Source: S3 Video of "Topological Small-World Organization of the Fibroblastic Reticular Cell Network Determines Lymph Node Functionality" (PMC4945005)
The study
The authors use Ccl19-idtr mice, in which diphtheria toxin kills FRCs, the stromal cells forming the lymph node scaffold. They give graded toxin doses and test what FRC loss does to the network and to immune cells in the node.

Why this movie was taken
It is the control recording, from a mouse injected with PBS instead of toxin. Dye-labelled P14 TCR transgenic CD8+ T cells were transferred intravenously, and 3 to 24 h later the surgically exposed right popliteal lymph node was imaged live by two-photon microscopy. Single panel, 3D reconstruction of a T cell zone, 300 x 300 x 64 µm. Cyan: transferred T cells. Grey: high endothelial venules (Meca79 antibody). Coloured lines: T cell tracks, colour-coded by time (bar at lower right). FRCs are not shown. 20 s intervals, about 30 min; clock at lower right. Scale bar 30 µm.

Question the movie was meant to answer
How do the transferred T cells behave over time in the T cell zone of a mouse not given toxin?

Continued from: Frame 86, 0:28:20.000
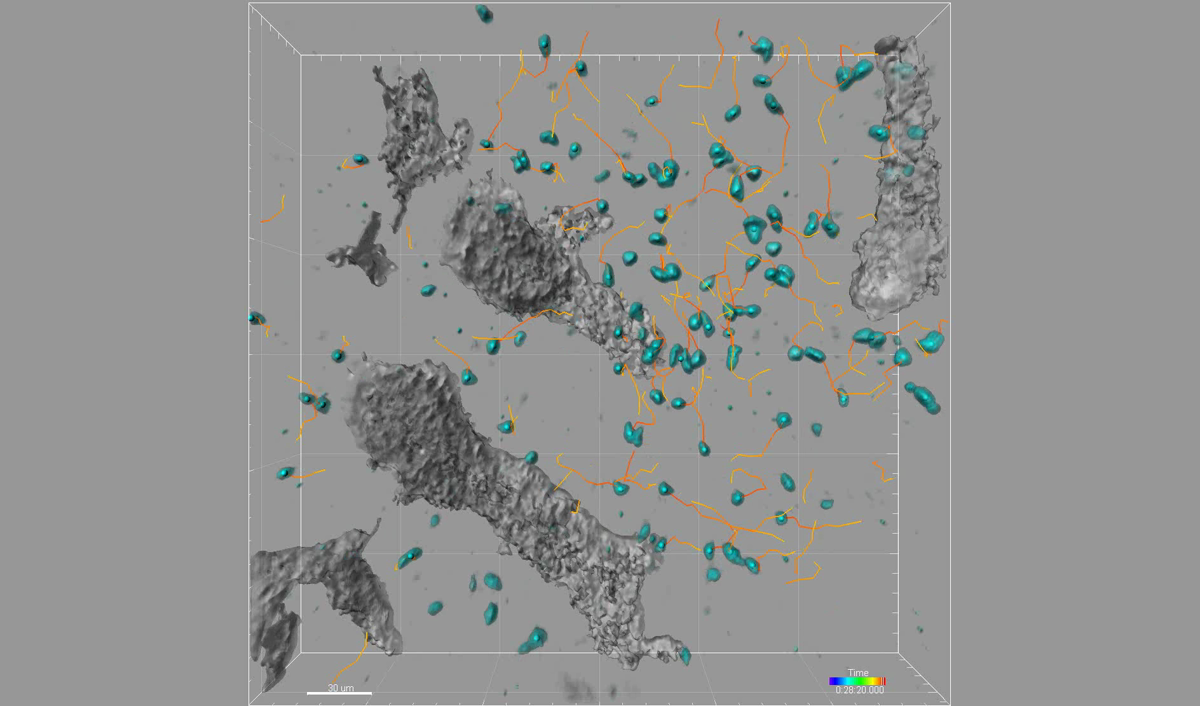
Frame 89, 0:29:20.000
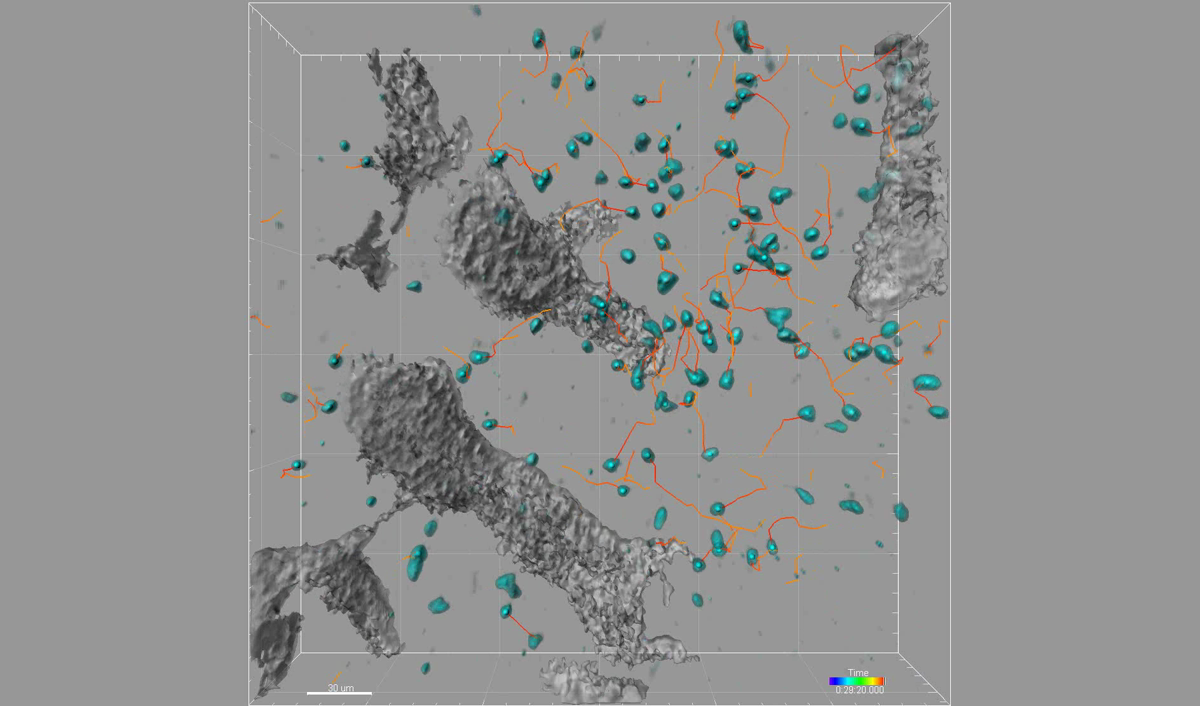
The T cells keep searching to nearly the end of the recording, and the gatherings of a minute ago are opening. The row at the upper venule's tip has spread into separate cells. The bunch beside the arrested cell above the dense region has parted into at least three, so those contacts were short. A cell still sits at the arrested cell's spot, and its short looping track suggests it is the same one, stalled on its own rather than held in a cluster. A new knot forms meanwhile toward the right-hand venule and begins to loosen.

Traffic along the upper venule's lower flank remains two-way: two cells each move 8 to 9 µm in opposite directions, one ending beside a neighbour near the lower venule. This again suits perivascular guidance without imposed direction, probably by unseen FRCs.

The slow cell between the large venules moves about 7 µm within 40 s, then stops, so it is probably alive and only weakly motile. After 29 minutes, the baseline in this toxin-free node remains fast, individually steered crawling with short encounters.

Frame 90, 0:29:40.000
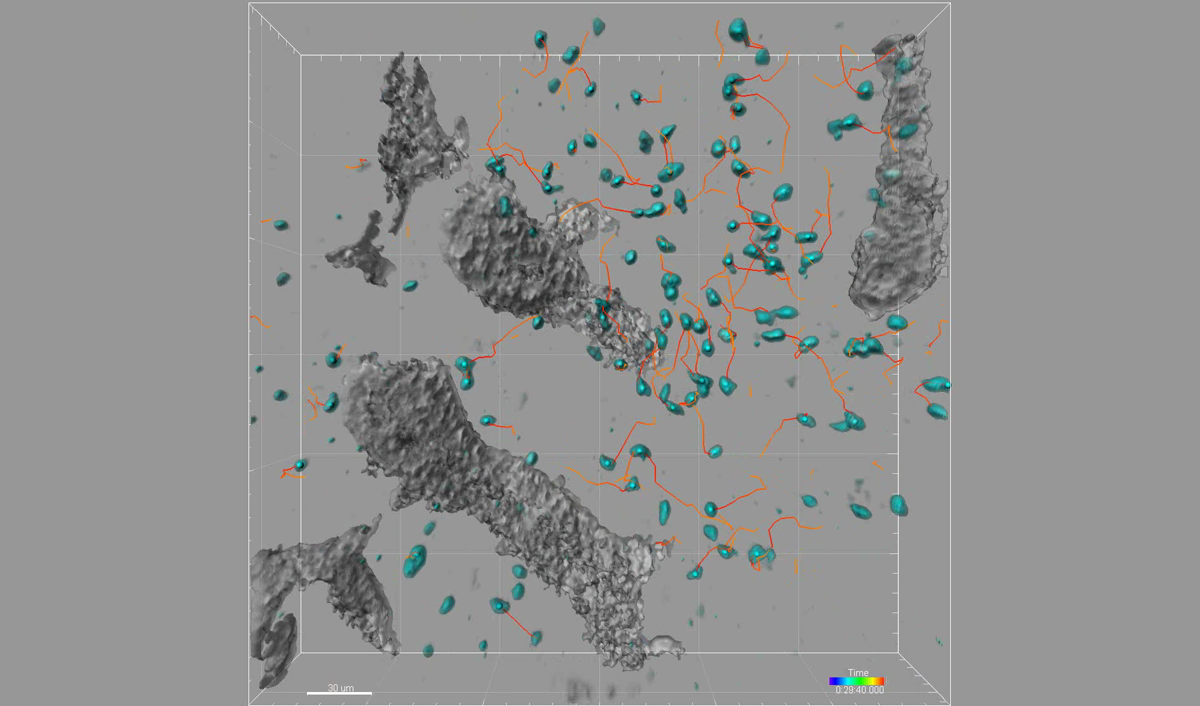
The T cells keep crawling, and within 20 s they open one knot while making several new pairings. In the tissue toward the right-hand venule, the knot loosens into separate cells, and one broad outline just below it resolves into two elongated cells, so overlap or contact explains its earlier size. Meanwhile, cells bunch below that venule's end, and pairs draw together beside its upper wall and near the upper venule's side branch.

In the gap, the cell that had come alongside a neighbour by the lower venule advances another 7 µm or so, near 20 µm/min, until the two nearly touch. Three cells at vessels are where they have been for over ten minutes: over the right-hand venule's wall, on the lower venule's upper flank and beside the lower-left vessel. Perivascular holding is plausible, though their depth is unknown.

Several cells newly visible at the far left need not have just arrived, because vessel fragments and a bridge fade together, probably from a depth shift.

With FRCs presumably intact, this node shows fast, individually steered search with mostly transient encounters and a few slow cells. Its dependence on FRCs can be judged only against toxin-treated nodes.

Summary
The transferred P14 CD8+ T cells crawl through the T cell zone by amoeboid movement, each choosing its own course. In nodes generally, FRCs supply the scaffold and the CCR7 ligands for this; neither is visible here. At 0:00 the cells are already in the tissue, dense between the upper and right-hand venules and sparse elsewhere. Clear runs mostly fall between 10 and 20 µm/min; across all outlines the projected median is near 8 µm/min, with no slowing to the end. Another intravital study of popliteal nodes found 8.9 ± 2.3 µm/min for T cells in parenchyma (PMC9715433). Cells alternate runs with pauses and turns. Groups form and dissolve within minutes: files at 14:40 and 16:00, knots at 17:20 and 19:00, crowds at the upper venule's tip at 22:00 and 28:20. Cells travel both ways along venule walls (17:40 to 29:20). About one in eight cells followed for five minutes or more stays within roughly 8 µm. Several hold beside or over venules for over ten minutes; one held at the lower venule's end from the start is lost from view at 17:00. The dense region persists to 29:40 at an almost constant density, although the sparse gap between the large venules gains cells.

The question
Without toxin, the T cells behave as a motile, searching population: fast crawling with frequent turns, no common heading, mostly brief encounters and a slow minority. The movie answers this clearly in qualitative terms. Two-minute displacements average about 12 µm but nearly cancel when summed as vectors, and the venules drift only about 8 µm in 20 minutes. It answers only partly for numbers: speeds are in projection, links fail in crowds, many cells lack displayed tracks, and old segments disappear. FRC contact, antigen encounter and vessel crossing are not shown. The companion recording at 8 ng/g toxin shows about 10 outlines per frame against about 90 here, in under half the area, and smaller frame-to-frame shifts (median near 5 against 8 to 9 µm/min by the same measure). That fits a role for FRCs, but one recording each, with very different cell densities, cannot establish it.

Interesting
1. T cells gather repeatedly beside the upper venule's side branch and, more intermittently, at its tip (9:00, 17:20, 22:00, 28:20). Mean local density beside the side branch is about twice the average of the dense region. This could mark an FRC junction or dendritic cell. I am fairly sure of the recurrence, unsure of the cause. Imaging with FRC and dendritic cell reporters, and comparing dwell times with randomised tracks, would test it.

2. Venule walls seem both to guide and to hold T cells. Cells travel both ways along flanks, and one follows another's route around the upper venule's blunt end (about 16:20 to 19:00) and along the lower venule (23:00), while a few stay at walls for over ten minutes. In other work, T cells spend 21 ± 18 min in the channel between endothelium and perivascular FRCs, at about 5 µm/min (PMC9715433). I am moderately sure of the traffic and holding, less so of wall contact. Measuring 3D distance to Meca79-positive walls and labelling perivascular FRCs would help.

3. The dense region outlasts 30 minutes of fast crawling. At the measured projected spread, random motion should move cells about 50 µm along each axis in that time, close to half the region's width, so slowness alone explains the persistence poorly. Local chemokine, scaffold density, a zone boundary or balanced inflow could maintain it. I am sure of the persistence only. Longer imaging, diffusion modelling and CCL21 or FRC staining of the same volume would distinguish these.

